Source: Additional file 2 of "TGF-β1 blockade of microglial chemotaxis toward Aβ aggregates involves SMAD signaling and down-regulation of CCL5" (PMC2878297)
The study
The authors use BV-2 cells, a mouse microglial cell line, in culture to ask how microglia behave in the presence of aggregated amyloid-beta (Aβ) peptide, and whether the cytokine TGF-β1 alters that behaviour. They use time-lapse recording, cell tracing, transwell assays and molecular assays.

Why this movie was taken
It is the Aβ-only condition, without TGF-β1, in a set of four recordings (control, Aβ, TGF-β1, and TGF-β1 plus Aβ). Cells were seeded in a 35-mm plate, incubated for 2 h, and given aggregated Aβ labelled with the green fluorophore FAM. Single panel: grey is the transmitted-light image of the cells; green is fluorescence from the FAM-labelled Aβ. The cells themselves carry no stated fluorescent marker. The methods imply about 3 min between recorded frames; the file contains many repeated frames, and the total duration of this movie is not stated. No clock or scale bar is visible in the frames shown.

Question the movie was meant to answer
How do the cells move, and how are they distributed relative to the green material over time?

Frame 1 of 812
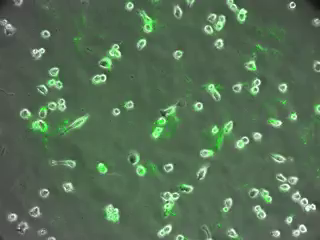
BV-2 microglia are immortalised relatives of the brain's resident phagocytes. In other work, microglia bind fibrillar Aβ through receptors such as CD36, scavenger receptor A and TLRs, which drive actin-based engulfment and inflammatory signalling, and they crawl by extending a leading edge and retracting the rear. Here they share a dish with aggregated FAM-Aβ and no added TGF-β1, so the movie tests what the cells do by themselves: wander, steer toward aggregates, or gather and clear them.

At this starting point the population is dispersed, as single cells, pairs and small clusters. Most cells are compact and phase-bright, so they are weakly spread; pairs could be recent divisions or simply neighbours. A minority are spindle-shaped or trail a thin process, a polarised form that suggests migration but cannot prove it in one frame.

Contact with the peptide has already begun. Many cells carry FAM-Aβ, some concentrated at one end, while others nearby have little or none. Wispy deposits also lie on the substrate between cells, including a streak bridging two cells in the close-up, so peptide remains to be collected. Widefield signal cannot separate engulfed Aβ from Aβ stuck to the surface, and chance encounter could explain the present overlap as well as attraction.

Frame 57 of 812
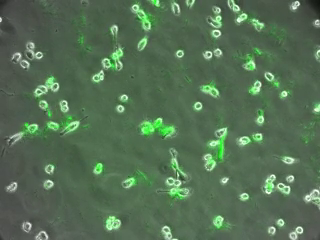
The microglia are now gathering Aβ as well as touching it, pulling loose deposits into compact masses. In the central group, the wispy peptide around the cells disappears while the signal on them grows brighter and denser. One member draws out a long, thin process, but its flared tip stays put on the dish while its body moves back into the group, so this is probably a stuck end rather than a reach outward; the process is lost as the group compacts. A nearby cell crawls in and joins. By the end these cells are broad, ragged and heavily loaded with FAM-Aβ.

To their right, the diffuse streak between cells has become a straight, dense cord with cells lined up along it. Actomyosin traction through Aβ-binding receptors probably bundles the fibrils. The cord remains outside the cell bodies, so collection is running ahead of engulfment, at least here. A previously unlabelled cell has moved to its lower end, and that pair now carries peptide.

These approaches suggest attraction, but random crawling with capture on contact would also fit: cells in peptide-poor areas move too, and some deposits remain unvisited.

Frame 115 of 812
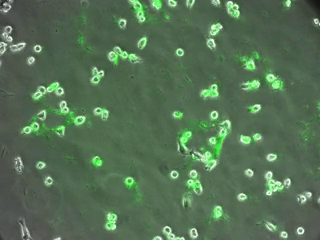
The microglia are now moving Aβ around the dish as well as bundling it where it lies. Near the upper right edge, a labelled cell crawls through a wispy deposit and moves off as a bright compact body, leaving that patch nearly bare. Right of the cord, another cell turns and crawls with a peptide rod still attached, so its cargo is firmly bound, though not visibly engulfed.

The central group's compaction was temporary: its members separate, probably because their traction exceeds their adhesion to one another. The most loaded part travels toward the cord, and speckled peptide is left between the parting cells. One cell appears to leave this group, stretch out, round up and reach the cord's upper end, while another joins the lower end.

The cord stays dense, so engulfment remains slow or limited. The convergence favours local attraction, by peptide or neighbours, but stationary unlabelled cells and untouched deposits elsewhere argue against dish-wide guidance.

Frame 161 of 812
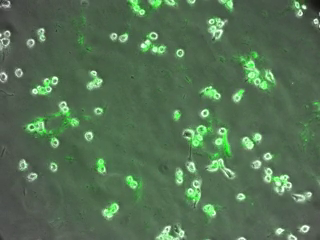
The microglia now show that holding Aβ is reversible. Cells at the cord's lower end shift away from it, one stretching outward, and the cord swings through vertical to finish with a tapered free end below and a cell still at its top. The departing cell probably dragged the cord before its grip failed; the cord remains mostly intact, so these cells have not cleared it.

Another cell appears to leave the upper end, visit an unlabelled neighbour, extend and retract a process, then round up in the loaded group left of the cord, now carrying peptide. That reversal looks more like local exploration than steady steering. In contrast, the rod-bearing cell turns again and keeps its cargo.

Toward the upper right, two labelled pairs converge beside a wispy deposit, forming a larger peptide-rich cluster. Cells therefore still accumulate around Aβ, but their departures from the cord weaken a simple attraction account; capture and cell–cell adhesion could contribute.

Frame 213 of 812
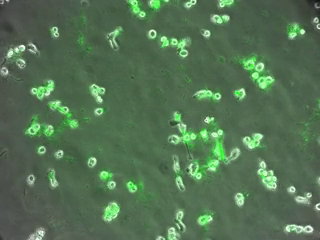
The microglia now revisit Aβ and work on deposits where they lie. The unlabelled cell that left the cord fans out, stretches toward the cluster on its right, then appears to reverse, ending with its narrow tip at the cord's lower end. This return makes the earlier departure look like local searching, although chance re-encounter still fits. Beside the cord, a loaded cell loses its rounded outline as the cord becomes broader and shifts toward the cells; spreading and pulling on bundled fibrils probably explain this, without showing engulfment.

In the left-hand ring of wispy peptide, a pair at the upper corner draws the upper arc in: its strands shorten toward the pair, both cells become labelled, and only remnants are left there. The lower arc persists. Thin deposits near a cell therefore move more readily than the dense cord.

Above the cord, one round cell shrinks into small bright fragments, probably dying; one event cannot implicate Aβ toxicity. Distant deposits at the far right and upper left remain unvisited, so any guidance still looks short-range.

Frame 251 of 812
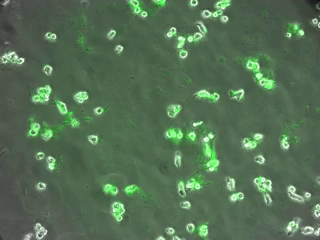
The microglia now reach one distant Aβ deposit and begin to haul it, while contact with the cord still fails to hold a cell. At the far right, a cell enters from the field edge, crosses the wispy peptide and stops at its inner side with a dense FAM-Aβ mass attached, possibly including a second cell. The loose peptide outside the cell shifts inward by about one and a half cell diameters while most of its signal remains, so the strands are being pulled in more than cleared. The upper-left deposit remains unused even though two cells separate and stay within a few cell diameters, so proximity alone does not ensure recruitment.

The searching cell releases the cord's lower end, turns, rounds partly and crawls away without obvious cargo. Touching Aβ is therefore insufficient for capture; receptor engagement may be too weak, or the dense bundle too firmly anchored. Left of the cord, an unlabelled cell joins a loaded group, while another stretches a tether from that group, detaches and compacts, still labelled.

At the far left, cells with little visible peptide also cluster, supporting cell–cell adhesion as a separate cause of gathering, though signal is weaker toward that edge.

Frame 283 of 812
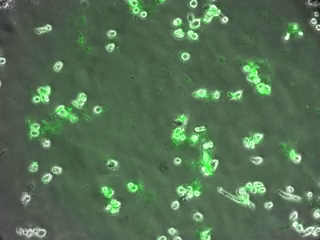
The microglia now use long, reversible extensions, whether or not much Aβ is present. Above the loaded group left of the cord, one cell stretches into a fork-ended spindle with a FAM-Aβ spot along its body, then abruptly shortens beside the group, still labelled. Its leading end probably gained a firmer hold before actomyosin retracted the rear. Lower right of the cord, a nearly unlabelled cell meets a pair and compacts; it then pushes out a very long process across bare substrate, away from the adjacent cluster that its partners come to touch. Peptide is scarce on that route, so this looks like exploration of the dish rather than a reach for Aβ or a neighbour.

At the cord's lower end, a weakly labelled cell spreads and stays alongside; the dense core persists. In contrast, the outer site of the far-right deposit is now almost bare, but loose peptide remains bunched beside the loaded cell. That supports easier hauling of thin deposits, without showing uptake.

The far-left cluster drifts out of view, leaving one cell at the edge, so it cannot show whether such gatherings last. The upper-left deposit still recruits nobody.

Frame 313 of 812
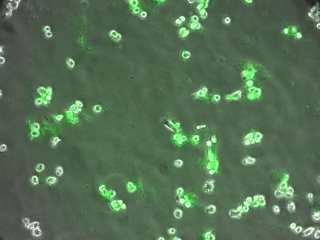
The microglia now haul an Aβ deposit farther and pull free of neighbours. At the far right, the loaded cell mass crawls down to a spindle-shaped pair; the wispy peptide follows and its former site is left bare. Probably, traction through Aβ-binding receptors exceeded the deposit's grip on the dish.

Lower right of the cord, the long process proves to be a leading arm: its tip holds its place on the dish while the cell lets go of its cluster and shortens up to that tip. It then crawls toward the cord's lower end, where it rounds up still almost unlabelled. This fits short-range attraction, but one approach without capture could be chance. The cell alongside the cord merges into its labelled mass, yet the peptide core persists.

Left of centre, weakly labelled cells join a loaded group. Near the unused upper-left deposit, two cells instead meet each other, supporting Aβ-independent adhesion. Farther left, a long-standing pair, one member elongated, packs so closely that it briefly looks like one cell, then shows as two round cells again; lasting peptide-poor contact explains this without a division.

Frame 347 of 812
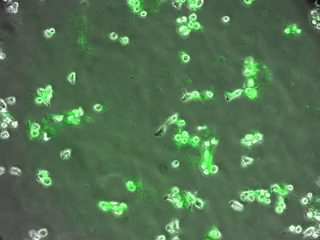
The microglia now keep merging into larger peptide-bearing groups, while showing that association with the cord is not uptake. The cell that had merged into the cord's lower end reappears there as a round cell with little label, and the dense FAM-Aβ core remains. It had probably spread over the fibrils without engulfing them.

The almost unlabelled cell that approached the cord turns away. It pairs with a neighbour, sends a thin process to the loaded group below, and both cells then crawl into that group. This weakens my case for attraction to the cord; cues or adhesion from neighbours, or peptide there, could explain the choice.

Two loaded groups well below the former ring also fuse, and the lower-right clusters draw together. Yet left of the cord a cell extends a broad front away from its loaded group, so Aβ does not immobilise cells. The pair near the unused upper-left deposit separates, so peptide-poor contacts can be brief.

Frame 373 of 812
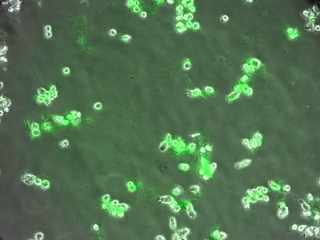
The microglia now tighten their groups, and cells that stray are often drawn back. The cell that had spread a broad front away from the loaded group left of the cord stays attached to a small labelled neighbour, swings its front around, stretches upward, then shortens and ends against the group. Its departure was therefore a tethered excursion: probably protrusion explored while adhesion held the rear, and contraction then reeled it in.

Recruitment continues on both sides. Almost unlabelled cells at the far left crawl to a labelled pair, and an elongated cell at the lower right enters a cluster that then compacts. Neighbour adhesion or released cues could explain these joins as well as Aβ.

In the right-hand group, a cell stretches over the edge of the remaining speckled wisp and rounds up. The exposed wisp drops to less than half its earlier signal, but a cell covering or bunching it would do the same, so collection is not shown. The cord's core persists, although its lower cell flattens against it again. Below the cord, two cells pull clear of a loaded group, so aggregation remains reversible. The upper-left deposit is still unvisited.

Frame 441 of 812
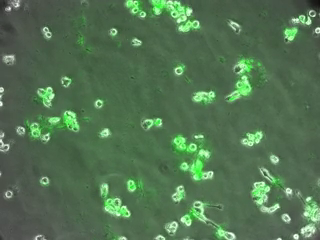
The microglia now break up groups about as readily as they form them, so Aβ-loaded clusters behave as reversible assemblies. The tethered cell left of the cord stretches outward again and this time leaves with its small labelled neighbour. My "reeled in" was only a pause; the pair probably adheres to each other more firmly than to the group. The far-left chain also separates into single cells.

At the cord, one weakly labelled cell reaches the lower end, crawls away trailing a thin process still attached there, then loses that link and joins the group below. The trailing process suggests adhesion at the rear that traction finally overcame. In that lower group, a cell stretches to bridge a labelled pair, while the newly joined cell moves in and draws out a second process sideways, mostly by pulling its body away from the tip.

The right-hand group spreads and the arc of speckled peptide beside it is exposed again, about as bright as before. Its earlier dimming was therefore mainly covering or bunching, and the Aβ was still there. The cord's core and the unvisited upper-left deposit persist, again arguing against efficient clearance or long-range guidance.

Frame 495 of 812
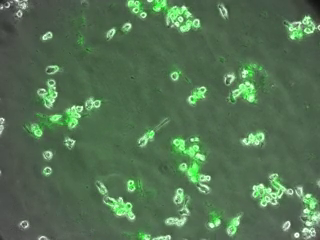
The microglia now show that much of their stretching comes from crawling away from a point where part of the cell stays stuck. Left of the cord, the departed pair draws out a thin process with a flared tip; the tip stays put while the bodies move away, so this is probably a trailing anchor. In the group below the cord, the bridge to the labelled pair breaks, leaving diffuse Aβ near round cells. The sideways process also keeps its far tip in place as its cell draws back, then is lost, so it too behaves as an anchor rather than an outward probe.

One nearly unlabelled cell from that broken group crawls up to the cord's lower end, again without visible clearance of the core. Elsewhere two weakly labelled singles meet and join the loaded group on their left, while top-right and lower-right groups coalesce. The right-hand group instead sheds a cell, and its arc of peptide remains. Two cells near the unvisited upper-left deposit meet and part, ignoring it, so gathering still looks local.

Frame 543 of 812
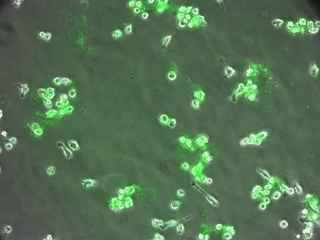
The microglia now show that a stuck process can mark the route back as well as the rear of a departure. Left of the cord, the labelled pair first strains away while its flared tip stays put, with one cell spreading a ruffled front; the front then collapses, the pair compacts, the process disappears and both cells crawl to where the tip had been. I called it a trailing anchor, but it was not only that: lost protrusion probably let contraction or a new front reverse them.

Two other cells stretch away similarly, one from the cord's lower end and one from the top group, each still linked by a long thin process. The cord's core remains.

Near the bottom, a labelled pair joins the loaded group below while the wispy streak beside it shrinks into a bright hook on the pair, so Aβ is gathered as cells merge. A nearly unlabelled cell leaves the same group, and two peptide-poor cells meet farther left, so both uptake-independent contact and dispersal continue. The upper-left deposit remains unvisited.

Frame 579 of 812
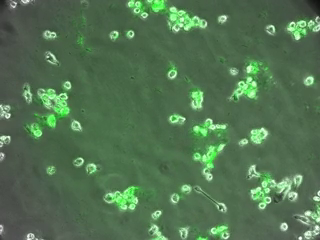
The microglia now show that some of their long processes grip the dish rather than a neighbour. The stretched cell below the cord holds its far tip almost still while its rounded body shifts slightly farther away, and the loaded cells around the cord draw upward, leaving that tip alone on bare substrate. I called it linked to the cord; a substrate anchor now fits better. In contrast, the top group's tethered cell stretches briefly, then shortens quickly and merges, so a hold within the group can guide a return, probably through actomyosin contraction.

The cord's cells lengthen and regroup without clearing its dense FAM-Aβ. Below the left-hand group, streaky peptide thins as a compact, bright mass forms, consistent with gathering, though not proof of engulfment.

Dispersal continues: one weakly labelled cell leaves that same group upward, and the pair below it splits, one cell approaching the group and the other a peptide-poor neighbour. The upper-left deposit stays unvisited, still arguing against long-range guidance.

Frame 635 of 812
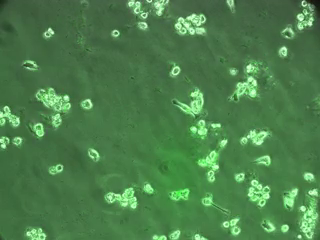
The microglia now show that a polarised cell can reverse along its own axis. Below the cord, the stretched cell keeps its far tip fixed while a small ruffled front forms beyond the body; the body then slides back toward that tip and the front draws out into a second thin process. The first process is finally lost, leaving the cell pointing the other way. A substrate anchor still fits, probably with opposing contractile pulls in competition.

Left of the cord, the labelled pair rejoins the loaded cells at its right, one cell stretching along their side. One of two cells near the unvisited upper-left deposit instead crawls to the top group, again favouring neighbours over that peptide. Dispersal persists at the lower right, where tangled cells separate and leave a compact rosette.

The cord stays bright until the last moment, when background fluorescence rises everywhere and contrast falls, so its sudden dimming is not evidence of clearance.

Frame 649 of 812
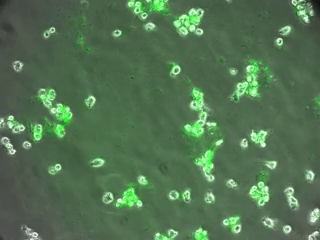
The microglia now sort loosely by how much Aβ they carry: weakly labelled cells peel away while loaded ones stay packed. At the bottom, left of centre, one nearly unlabelled cell leaves a group whose remaining members form a compact, peptide-rich mass. The left-hand group likewise stretches into a weakly labelled trio and a dense loaded part. Shared fibrils may help glue cells together, though cells with little adhesion might also simply collect less.

Below the cord, the reversed cell abruptly loses its second long process and rounds up almost in place, so its change of polarity did not carry it far. Probably the tip detached and contraction retracted it. The spindle beside the cord's upper group also shortens and merges, and cells now link that group to the loaded one beneath.

The raised background lasts a single recorded image; in the next one the FAM-Aβ masses stand out as brightly as before, so the dimming was an imaging flicker, not clearance. The bright pair below the cord proves weakly labelled and separates. The upper-left deposit remains unvisited.

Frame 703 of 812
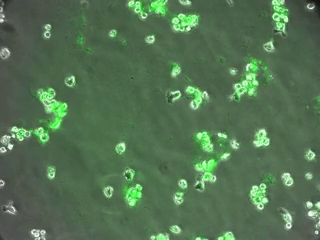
The microglia now mix weakly and heavily loaded cells again, so my reading of sorting by Aβ load was premature. At the far left, nearly unlabelled cells draw together and meet a labelled pair, extending a chain toward the left-hand group, whose loaded members pack closely.

Contact still often fails to hold cells. The link between the cord's upper group and the loaded cells beneath breaks as the upper group compacts, and one weakly labelled cell spreads from its left side and separates. Right of the cord, a cell touches a small cluster, then parts from it.

Below the cord, the cell that had reversed flattens and crawls up and left, drawing out a long process behind it whose tip stays on bare substrate. The tip then lets go, the cell compacts and keeps moving the same way, brushes a neighbouring pair and ends spread against the group's lower end. Probably rear adhesion only delayed it; here the stuck tip did not call it back. Another weakly labelled cell crawls up to the cord's right side, yet dense FAM-Aβ remains. The upper-left deposit stays unvisited, again favouring short-range encounters.

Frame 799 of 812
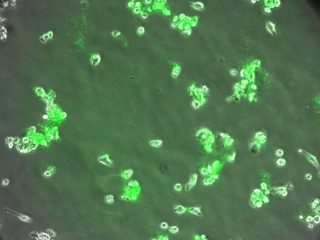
The microglia keep exchanging members between peptide-bearing groups, and one finally takes hold of the upper-left deposit. A cell crawls up to that deposit's lower end; the peptide bends by about half a cell diameter toward the path of the cell, and the side of the cell facing it gains FAM-Aβ. As the cell turns away to the right, it trails a thin labelled strand still joined to the deposit, which largely springs back and stays where it was. Contact therefore allows capture and pulling here too; the long neglect probably means that no cell had touched it.

The weakly labelled cell that left the cord's upper group crawls down and merges into the loaded group below, which had meanwhile shed another cell to its left. At the lower end, the flattened cell again stretches out, holds on by a thin process, then breaks free. Adhesion and traction probably remain closely matched.

At the far left, the chain fuses with the left-hand group into one peptide-rich mass. A cell from the upper right joins the right-hand group, where the speckled arc dims and the cells brighten; collection is possible, but this arc has dimmed and returned before. Below the cord, two separating cells keep FAM-Aβ between them, possibly a shared adhesive tether. The cord's dense peptide survives.

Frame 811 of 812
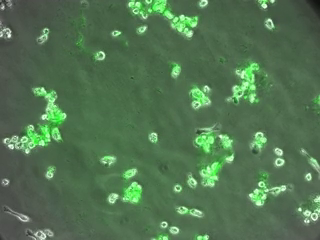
The microglia end the recording still exchanging places around persistent Aβ. On the cord's upper group, a weakly labelled cell emerges from the top, first as a faint flat edge, then as a broad, thin, fork-ended cell stretched along the packed members. Probably its actin-driven protrusion found a firm hold on the dish, although it has not separated. Nearby, the elongated cell beside the cord's lower end shortens without joining.

At the top, a loaded cell closes the gap between two peptide-rich groups, so coalescence continues too. The two cells below the cord lie end to end with FAM-Aβ between them; shared Aβ or ordinary adhesion could hold them.

The cell at the upper-left deposit edges farther away, labelled on its near side and still strung to the deposit by a faint strand, while most of the peptide stays in place. It is pulling on fibrils that hold to the dish, not clearing them. Overall, the cells have gathered much FAM-Aβ into clusters, but the lasting cord and the mostly intact deposit show incomplete clearance. Capture on contact and cell–cell adhesion explain this as well as short-range attraction; a peptide-free dish is the test of how much the Aβ adds.

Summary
BV-2 microglia crawl, grip loose Aβ and one another, and probably use actomyosin traction to gather both. At frame 1 they are mostly dispersed, many already carrying FAM-Aβ, with wispy peptide between them. By frame 57 they have compacted wisps and drawn one deposit into a dense cord. Through frames 115–251 they carry peptide away, converge on nearby deposits and sometimes leave them. Cells at the far right haul a deposit bodily from about frame 225 to 313, with little loss of loose peptide, and by frame 373 many cells sit in tight groups. From frame 441 onward groups shed, regain and exchange members, often through long processes that hold at one tip. A one-image background flicker at frame 635 masks the label. By frame 799 a cell has gripped and pulled the long-neglected upper-left deposit. At frame 811 large peptide-rich groups dominate, although single cells and peptide-poor groups remain. Dense Aβ persists around the former cord, and the area of bright FAM-Aβ more than doubles between frames 1 and 811, so gathering clearly outpaced clearance. The file holds about 270 distinct images, roughly 13–14 h if they are 3 min apart.

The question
The movie answers this largely for distribution. Cells start scattered and gather into labelled groups: close neighbours (within about one and a half cell diameters) rise from 0.7 to 1.4 times the chance level, whereas in the control recording they stay at 0.6–0.7. Aβ therefore probably adds to ordinary adhesion, although this is one field each. Movement is slow, intermittent and reversible (frames 115–251 and 441–579): the typical shift between images stays near an eighth of a cell diameter, while control cells come to shift more. Attraction is not established. The upper-left deposit waited until about frame 760 for a visitor, which argues against dish-wide guidance, and cells also move the peptide, capture it on contact and adhere to peptide-poor neighbours. With TGF-β1 plus Aβ the same clustering measure hardly changes (0.9 to 1.0), but the deposits there look different, so matched repeats are needed.

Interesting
1. Microglia bundle Aβ into a cord by frame 57, and dense peptide remains there much later. In mice, removing microglia late reduces plaque compaction (PMC11621353), so bundling may be part of that role. Compaction might also shield fibrils from uptake. I am fairly sure of the bundling, unsure of the shielding. Confocal imaging with a surface-fluorescence quencher, with and without myosin inhibition, would separate gathering from engulfment.

2. The upper-left deposit stays untouched while cells wander within a few cell diameters, yet the first cell to touch it bends it, becomes labelled and trails a strand (frames 759–811). Lack of contact, not resistance to capture, probably explains most of the neglect. One contact is little evidence; patterned deposits with tracked approach paths would separate chance encounter from attraction.

3. Stuck processes sometimes precede return: the pair left of the cord goes back to its anchored tip by frame 543, and another cell reverses along its axis by frame 635. But that same cell later leaves a stuck tip without returning (frames 649–703), so anchors may only delay cells. Cutting processes by laser, or labelling actin and adhesions, then comparing return rates would test it.

